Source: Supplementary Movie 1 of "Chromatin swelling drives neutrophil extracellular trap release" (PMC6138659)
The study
The authors isolate neutrophils from the blood of healthy donors, stimulate them in culture, and use live fluorescence microscopy and atomic force microscopy to study NETosis, the process by which neutrophils can release their own DNA as neutrophil extracellular traps (NETs).

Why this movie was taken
It is part of the basic description of stimulated cells, imaging chromatin and cell membrane together in real time. The cells were stimulated with 100 nM PMA (phorbol-myristate acetate). Blue is chromatin (Hoechst 33342); red is membrane (PKH26). It is a single-panel, two-colour confocal (CLSM) time-lapse of one field with several cells. The methods give one picture every 2 min for 2D confocal movies. The printed clock runs from 00:34:00 to 03:12:00 h, apparently counted from stimulation; the earlier period is not shown. Scale bar 10 µm. The temperature is not stated for this movie.

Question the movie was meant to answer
What happens, if anything, to the chromatin, the membrane and the shape of each cell over time after PMA stimulation, and when?

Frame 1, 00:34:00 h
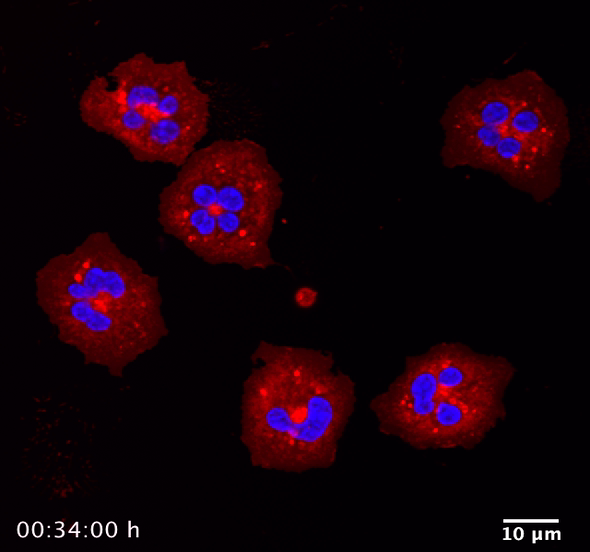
These six human neutrophils are short-lived phagocytes that normally crawl, engulf microbes and release granule contents. Their DNA is packed as dense heterochromatin in a few lobes joined by thin bridges, and a lamina and cytoskeleton help hold nucleus and cell in shape. PMA bypasses surface receptors and activates protein kinase C directly. In other work this drives NADPH-oxidase ROS production, and granule enzymes such as elastase and myeloperoxidase then help loosen chromatin. The experiment asks whether and when that chromatin escapes first its nuclear envelope, then the plasma membrane.

At 34 min the cells are activated but structurally intact. They have flattened to about 20 µm across, with thin, ruffled, angular margins, as expected of adhesion and actin-driven spreading. Hoechst still fills compact, sharply bounded lobes, with no chromatin visible in the cytoplasm or outside. PKH26 marks the cell surface and also bright puncta and a cluster between the lobes, probably internalised membrane in endosomes gathered near the centrosome and Golgi. Membrane specks on the substrate may be remnants left by moving or retracting cells. The small Hoechst-negative sphere is probably a platelet or membrane vesicle. Any biochemical priming is invisible here.

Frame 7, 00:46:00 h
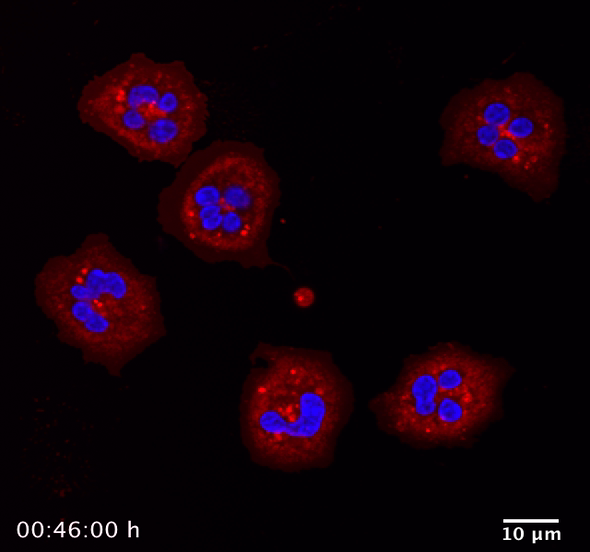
One neutrophil, the central cell, has begun to reorganise ahead of its neighbours. Its PKH26-bright vesicles draw inward over about ten minutes, forming a ring around the nucleus and leaving a thin, vesicle-poor margin, while its outer footprint stays spread. Adhesion therefore persists as the cell's interior retracts, probably because the actin and microtubule networks that hold organelles outward are contracting or disassembling. From about 42 min one of its nuclear lobes becomes fainter and blurred while the others stay compact. This could be the start of chromatin loosening, but the lobe may simply be lifting out of the confocal plane as the cell body thickens; no chromatin has spread into the cytoplasm.

The other five cells keep dense, sharply bounded lobes. In several, the membrane cluster between the lobes shrinks or breaks into separate puncta, suggesting that centrally gathered endosomal or Golgi membranes are dispersing, although bleaching may add to the dimming. The uppermost cell fills in its marginal notch, so its edge can still remodel. The same stimulus is thus acting on unsynchronised cells.

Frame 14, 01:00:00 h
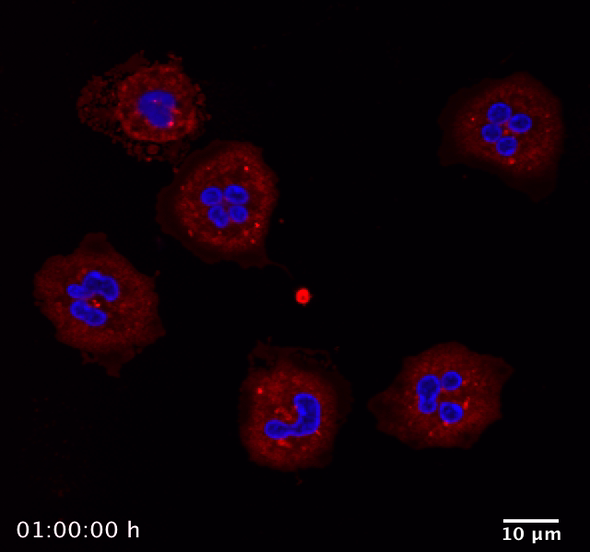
The uppermost neutrophil, not the central one, is the first to lose its normal architecture. Its edge frays by about 50 min, and the thin margin becomes a perforated, lacy sheet by 54 min while its lobes are still separate. Between 56 and 60 min the cell body contracts and the lobes converge into one compact, blurred Hoechst mass. Failing cortical actin and lamella adhesion probably leave membrane stuck to the substrate; in adherent neutrophils actin disassembly is an early event of NETosis (PMC7502743). The lobes may be merging as lamina and chromatin soften, or merely stacking as the cell rounds up; Hoechst has not filled the cytoplasm.

The central cell's faint lobe is sharp again, so its blurring was focal, not early decondensation, and its vesicle ring has loosened. In it and several neighbours the lobes show brighter borders and dimmer interiors. The central cell had this contrast at 34 min and it has grown only slightly, so it is mostly the normal layer of heterochromatin under the envelope, and chromatin is still organised. The lower-middle cell's upper margin begins to thin and perforate, so it may be next. The small sphere shrinks from about 3.5 to 2.8 µm and brightens, consistent with a condensing platelet or vesicle.

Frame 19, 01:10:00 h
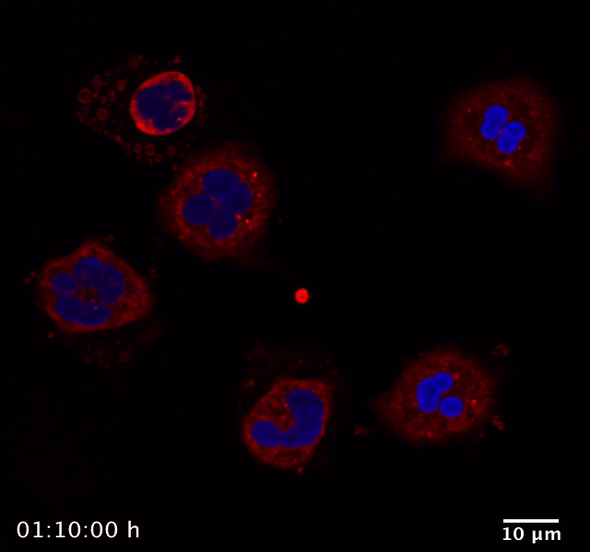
Chromatin decondensation is now under way in four of the six neutrophils. The lobes first lose their bright rims, become uniform and slightly more compact, then within 2 to 4 minutes swell and dim, as expected if the same DNA spreads through more volume. The left and lower-middle cells swell from about 68 min and the central cell by 70 min, its chromatin area more than doubling in one 2-min step and its lobes widening from roughly 4 to 6 µm. Their lobed outlines persist, so remaining envelope or a cohesive chromatin gel still holds the DNA together; in other work PMA disassembles lamin B within about an hour (PMC8899566), so the envelope may already be giving way. Loss of histone-DNA attraction may let the packed polymer expand by its own swelling pressure, more likely through proteolysis than citrullination: elastase inhibition impairs PMA-induced NETs, whereas PAD inhibitors do not (PMC5496738).

In the uppermost cell, chromatin doubles in area between 60 and 64 min to occupy most of the rounded body, supporting real softening over mere stacking; it then shrinks slightly with the body, whose outline halves from 60 to 70 min. The PKH26 boundary still contains it, while abandoned lamella membrane beads into vesicles. The central cell swells while still largely spread, so full retraction is not required first. The two right-hand cells have uniform, converging but compact lobes, and the lower one is retracting.

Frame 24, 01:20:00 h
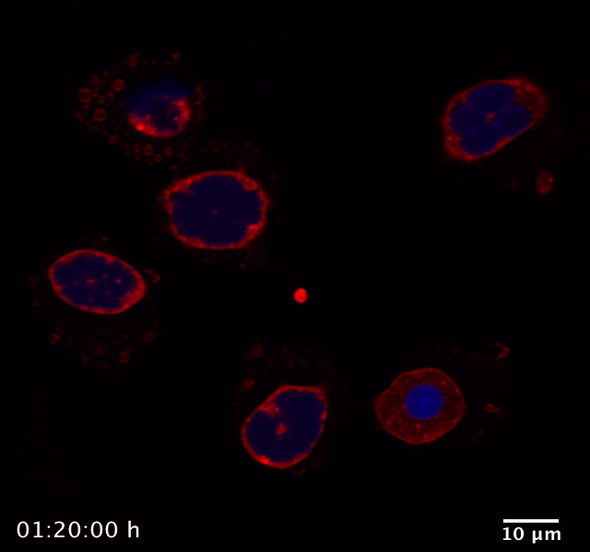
The uppermost neutrophil breaches its plasma membrane between 76 and 78 min, making it the first to release chromatin. Its body keeps contracting to about 8.5 µm and compresses the chromatin inside; then diffuse Hoechst extends past the upper side, the interior loses about half its signal, and PKH26 membrane remains as a crescent below. Such one-sided, abrupt failure suggests pressurised chromatin pushing through a weak spot, probably where cortical actin no longer supports the membrane; contraction of the body may add to the pressure.

In the central, left and lower-middle cells, expanding chromatin merges its lobes and presses organelles and cytoplasm into a thin PKH26-rich rim by about 76 min, trapping some membrane inside. The nuclear envelope has probably opened, though it is unlabelled, while the plasma membrane still holds. Chromatin in the central and lower-middle cells levels off near 180 and 150 µm2. In the left cell it peaks near 130 µm2 at 72 min and falls to about 100 µm2 as the cell rounds up, so the cell boundary now limits chromatin and can even squeeze it. The upper-right cell follows, swelling from 74 min as it retracts, with lobe outlines still visible.

The lower-right cell gathers its lobes into one round, compact nucleus by 74 min and rounds up by 80 min without chromatin filling the cell, so rounding and swelling are separable.

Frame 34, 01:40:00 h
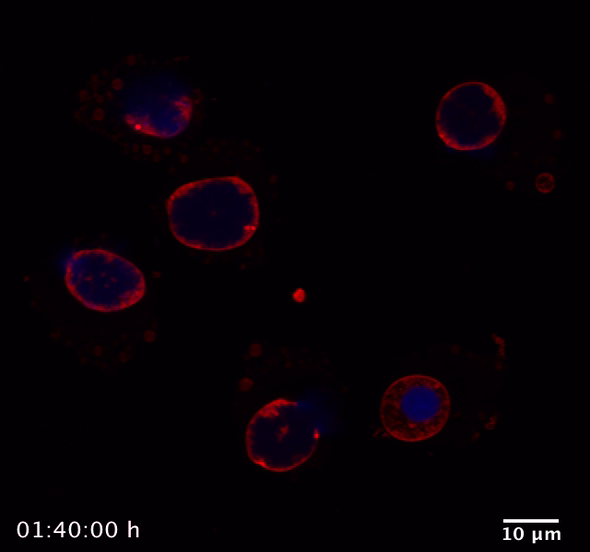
Chromatin release now spreads to more cells, well after their chromatin filled the interior. Hoechst appears outside the left neutrophil between 90 and 92 min, and the lower-middle cell ruptures between 98 and 100 min, opening a gap of about 6-7 µm in its PKH26 rim. Chromatin spills from that gap while the remaining rim keeps its curve, so the membrane fails locally. In both cells the interior dims as Hoechst appears outside, by about half in the left cell and a third in the lower-middle one, so rupture quickly relieves the packed chromatin. The delay from filling to rupture is about 15 min in the left cell and nearly 25 in the lower-middle one, suggesting that swollen chromatin presses on the boundary until a weakened cortex or membrane yields.

Before rupture these cells round up and their footprints shrink, probably as adhesions detach; volume loss cannot be inferred, because in a 3D recording from the same study PMA-treated cells grow taller as they round. The upper-right cell rounds by 84 min, keeps faint seams between its lobes until about 96 min, then shows faint external Hoechst at 98 min and a clear haze at 100 min while its interior dims, probably from a breach out of this plane, since the PKH26 rim looks unbroken. The central cell contracts but still holds its chromatin. The lower-right cell rounds to about 13 µm with its nucleus still compact, so rounding alone does not trigger decondensation.

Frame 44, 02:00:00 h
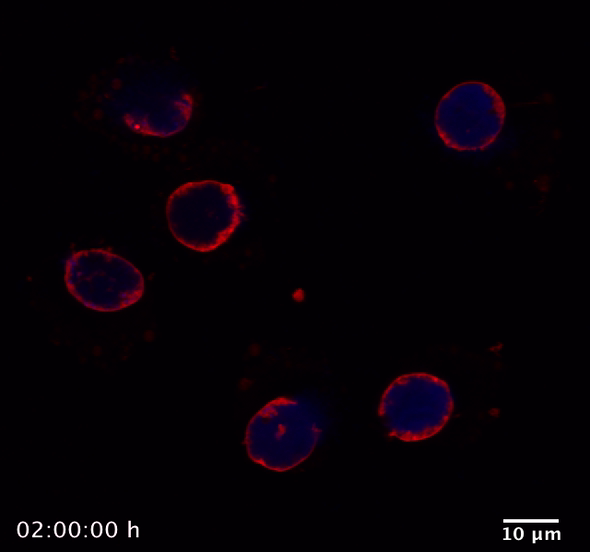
The last holdout, the lower-right neutrophil, now decondenses its chromatin, more than 30 minutes after rounding up. Its nucleus stays compact at about 7 µm through 112 min. By 114 min Hoechst has spread almost evenly through nucleus and cytoplasm, among PKH26 membranes that still outline the old nuclear space, so the nuclear envelope must have become leaky to chromatin within two minutes. By 116 min chromatin has pressed those membranes into a rim, and a gap of about 3 µm has opened in that rim on the side toward the lower-middle cell. Hoechst then brightens from this pole and the opposite one inward. The plasma membrane has therefore probably opened almost as soon as chromatin reached it; the cell widens only slightly, from about 12 to 12.5 µm. A long, variable lead-in thus ends in a switch lasting minutes.

The central neutrophil retracts from about 16 to 14 µm. At 112 min its interior dims and a faint, broad haze appears outside; by 114 min Hoechst concentrates beside its frayed side, the one facing away from the left cell, suggesting a small breach.

Ruptured cells keep their outlines, so the remaining chromatin probably acts as a cohesive gel. Hoechst brightens two- to threefold inside the upper-right and lower-middle cells after their breaches, perhaps because opened membranes admit more dye. The uppermost cell's released cloud thins as chromatin spreads or leaves the focal plane.

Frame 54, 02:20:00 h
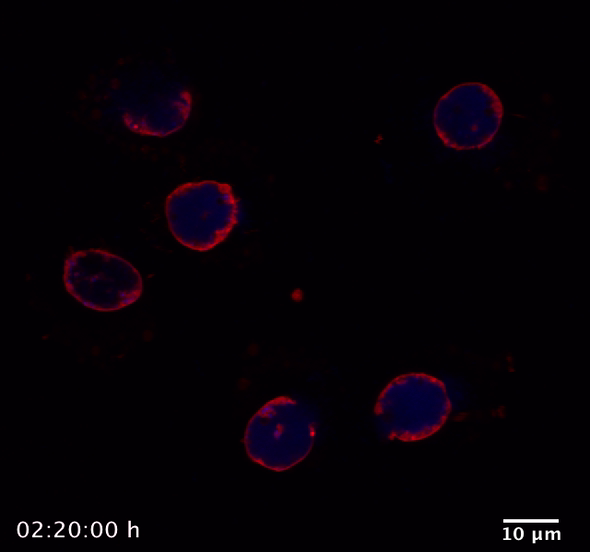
The lower-right neutrophil now spills chromatin visibly, so all six cells have shown Hoechst outside their boundaries. Its interior Hoechst climbs to a peak at about 126 min, then dims as haze spreads beyond the upper-right side from 126-130 min; by about 136 min a second haze lies at the gap in the PKH26 rim on the opposite side, which has been open since 116 min. Visible spread therefore lags the opening by 10 minutes or more. A round, Hoechst-free body sits in the gap, possibly a vesicle partly plugging it, and loosening of the chromatin may also be needed before it can flow out. Membrane opening came within minutes of swelling here, against 16 to 42 min in the other cells, so the swelling-to-rupture step varies too. The long lead-in may have weakened this cell's cortex before its chromatin swelled.

The central cell's external Hoechst persists beside its frayed rim, supporting a breach, and its interior brightens about twofold. Every cell has brightened inside after its own opening, which fits dye entering through a permeable membrane. Hoechst fades inside the left cell and outside the lower-middle cell, probably as chromatin disperses or the dye bleaches. The cells neither collapse nor reseal visibly, so the membrane shells and remaining chromatin now behave largely as passive material.

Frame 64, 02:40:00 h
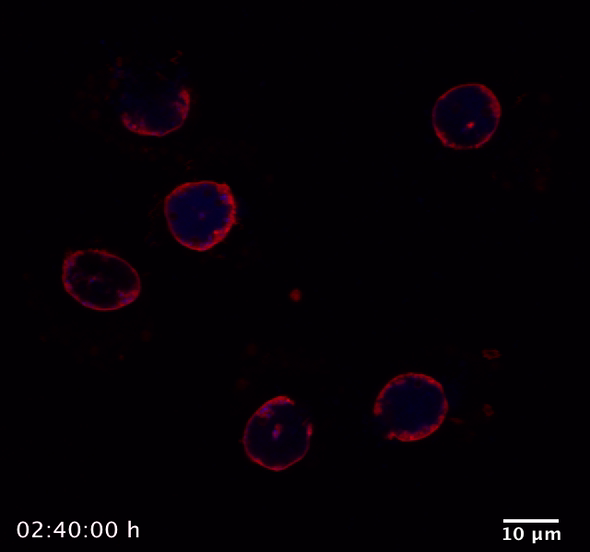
The six neutrophils stay as open membrane shells, and the main change is a gradual loss of chromatin signal from inside and around them. Hoechst falls by about half or more inside the left, lower-right, lower-middle and upper-right cells, and the haze outside the lower-right cell also drops by more than half. The central cell, with only a small apparent breach, holds its signal, peaking near 150 min. Because each cell's fading follows its own breach, uniform bleaching alone is unlikely. Chromatin is probably still expanding, thinning or leaving the focal plane, although dye loss could contribute.

The PKH26 rims keep their size, curvature and gaps, with no collapse or resealing. Trapped membranes in the lower-middle and left cells barely move, which fits a residual chromatin gel or membrane scaffold holding them in place. A membrane clump sharpens inside the upper-right cell by 144 min, probably by settling into focus. Fragments beside the lower-right cell change position, so some are loosely tethered, perhaps to released DNA too thin to see. These movements look passive, with no sign of active cell motility.

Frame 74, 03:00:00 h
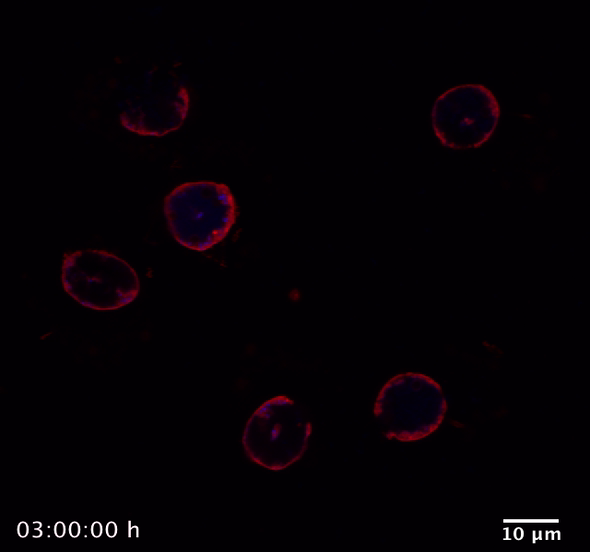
All six neutrophils remain open, immobile shells, and no new rupture or resealing is visible. Their PKH26 rims keep almost the same size, gaps and shape, so the membrane and whatever cortex or adhesion supports it are mechanically stable long after the contents have escaped.

Diffuse Hoechst keeps fading gradually, most clearly in the uppermost, upper-right and lower-right cells. The central cell again retains the most, which fits its narrow breach, though bleaching and dye loss may add to the decline. What persists best is Hoechst in small foci on trapped membrane, at the centre and along the rim of the central, left and lower-middle cells. These could be chromatin or mitochondrial DNA stuck to membrane, or simply dye held in lipid, so the earlier suggestion that a residual chromatin gel holds the trapped membranes is less secure for the nearly empty left cell.

Outside, membrane fragments appear and vanish between frames, so they probably drift or swing on tethers too thin to see.

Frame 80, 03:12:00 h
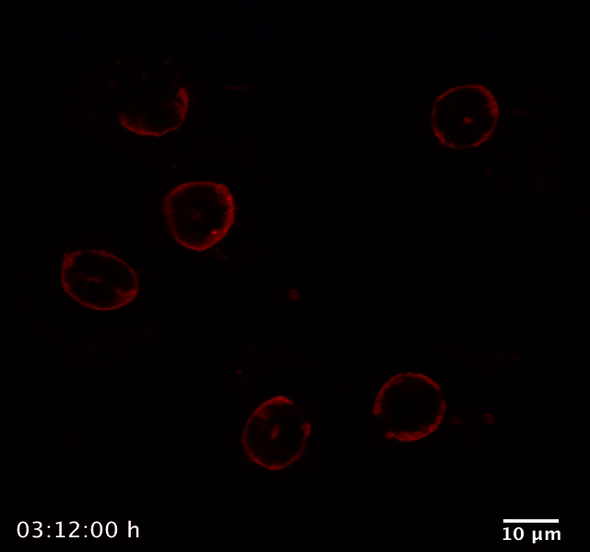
The six neutrophils are at their end state: open, motionless membrane shells that neither collapse nor reseal. Their PKH26 rims, gaps and trapped membranes hold their positions, so these structures probably need no living cell to maintain them. Fragments outside the lower-right and uppermost cells still shift between frames, consistent with passive drifting or tethering.

Residual Hoechst, strongest in the central cell, keeps falling slowly through 190 min, then vanishes from every cell at once in the final frame, together with the background level of that channel. Chromatin in six independently ruptured cells could not clear in the same two minutes, so this is almost certainly a missing channel, not DNA loss.

Across the movie, chromatin stays lobed for a variable lead-in, swells to fill the cell within minutes, then escapes through local membrane breaches. The time from the start of swelling to the first breach runs from a few minutes in the lower-right cell, through 16 to 32 min in four others, to about 42 min in the central cell. Chromatin swelling alone therefore does not set release time; membrane or cortical strength probably does too.

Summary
PMA activates protein kinase C directly. In other work, the resulting oxidants and granule enzymes loosen chromatin (PMC5496738), though this movie shows only chromatin and membrane. At 34 min all six neutrophils are spread, with compact nuclear lobes. Over 46-60 min vesicles rearrange, lobes converge in the uppermost cell and margins begin to fail, leaving membrane that beads into vesicles. Chromatin then swells from about 62 min in the uppermost cell, 68-74 min in four others and 112-114 min in the last. Within minutes to about 20 min it loses its lobes, fills the cell and presses organelle membranes into a rim, probably by its own swelling pressure once histone-DNA attraction weakens. The cells round up and shrink in footprint, before or during swelling and in some cells afterwards. The plasma membrane then opens locally, first at 76-78 min (uppermost), then at about 92 (left), 98 (upper-right), 100 (lower-middle), 112 (central) and 116 min (lower-right), and chromatin escapes. At opening the interior dims in the five earlier cells, and in all six Hoechst then brightens, probably as dye enters. Open, motionless shells remain to 192 min while the chromatin signal fades, probably through dispersal plus some dye loss.

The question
The movie answers the question clearly for the visible sequence and partly for its cause. Chromatin goes from compact lobes (00:34) to swollen lobes (01:10), then fills rounded cells and leaks through gaps (01:40), while the lower-right cell is still compact. By about 01:56 all six membranes appear to have opened, by about 02:10 all six cells have shown Hoechst outside, and by 02:40 they are open shells. The clearest gaps are in the lower-middle and lower-right cells; breaches of the central and upper-right cells are less certain in one optical plane. Nuclear-envelope rupture is inferred, since it is unlabelled. Events before 34 min are unseen, no unstimulated control is shown, and Hoechst's absence at 03:12 is probably a missing channel.

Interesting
First, rounding and decondensation can separate. The central cell's chromatin swells while it is still spread, whereas the lower-right cell stays round with a compact nucleus for over 30 min. Cytoskeletal retraction and chromatin loosening may be parallel branches. The separation is clear, the mechanism uncertain. Test: image actin and lamin B1 together, with myosin or elastase inhibitors.

Second, the wait between swelling and membrane opening varies widely: about 42 min in the central cell, 16-32 min in four others and only a few minutes in the lower-right cell, which swelled last. Cortical or membrane strength, perhaps falling with time after stimulation, may set release time. I am moderately sure, because breaches can lie out of plane and this is six cells. Test: 3D imaging with an impermeant DNA dye, plus atomic force microscopy before rupture and actin or cholesterol perturbation.

Third, opened shells keep their curvature and gaps for over an hour, so something passive supports them: residual cortex, adhesion or a thin chromatin gel. Persistence is clear, the support is a guess. Test: add DNase or depolymerise actin after rupture and watch for collapse.

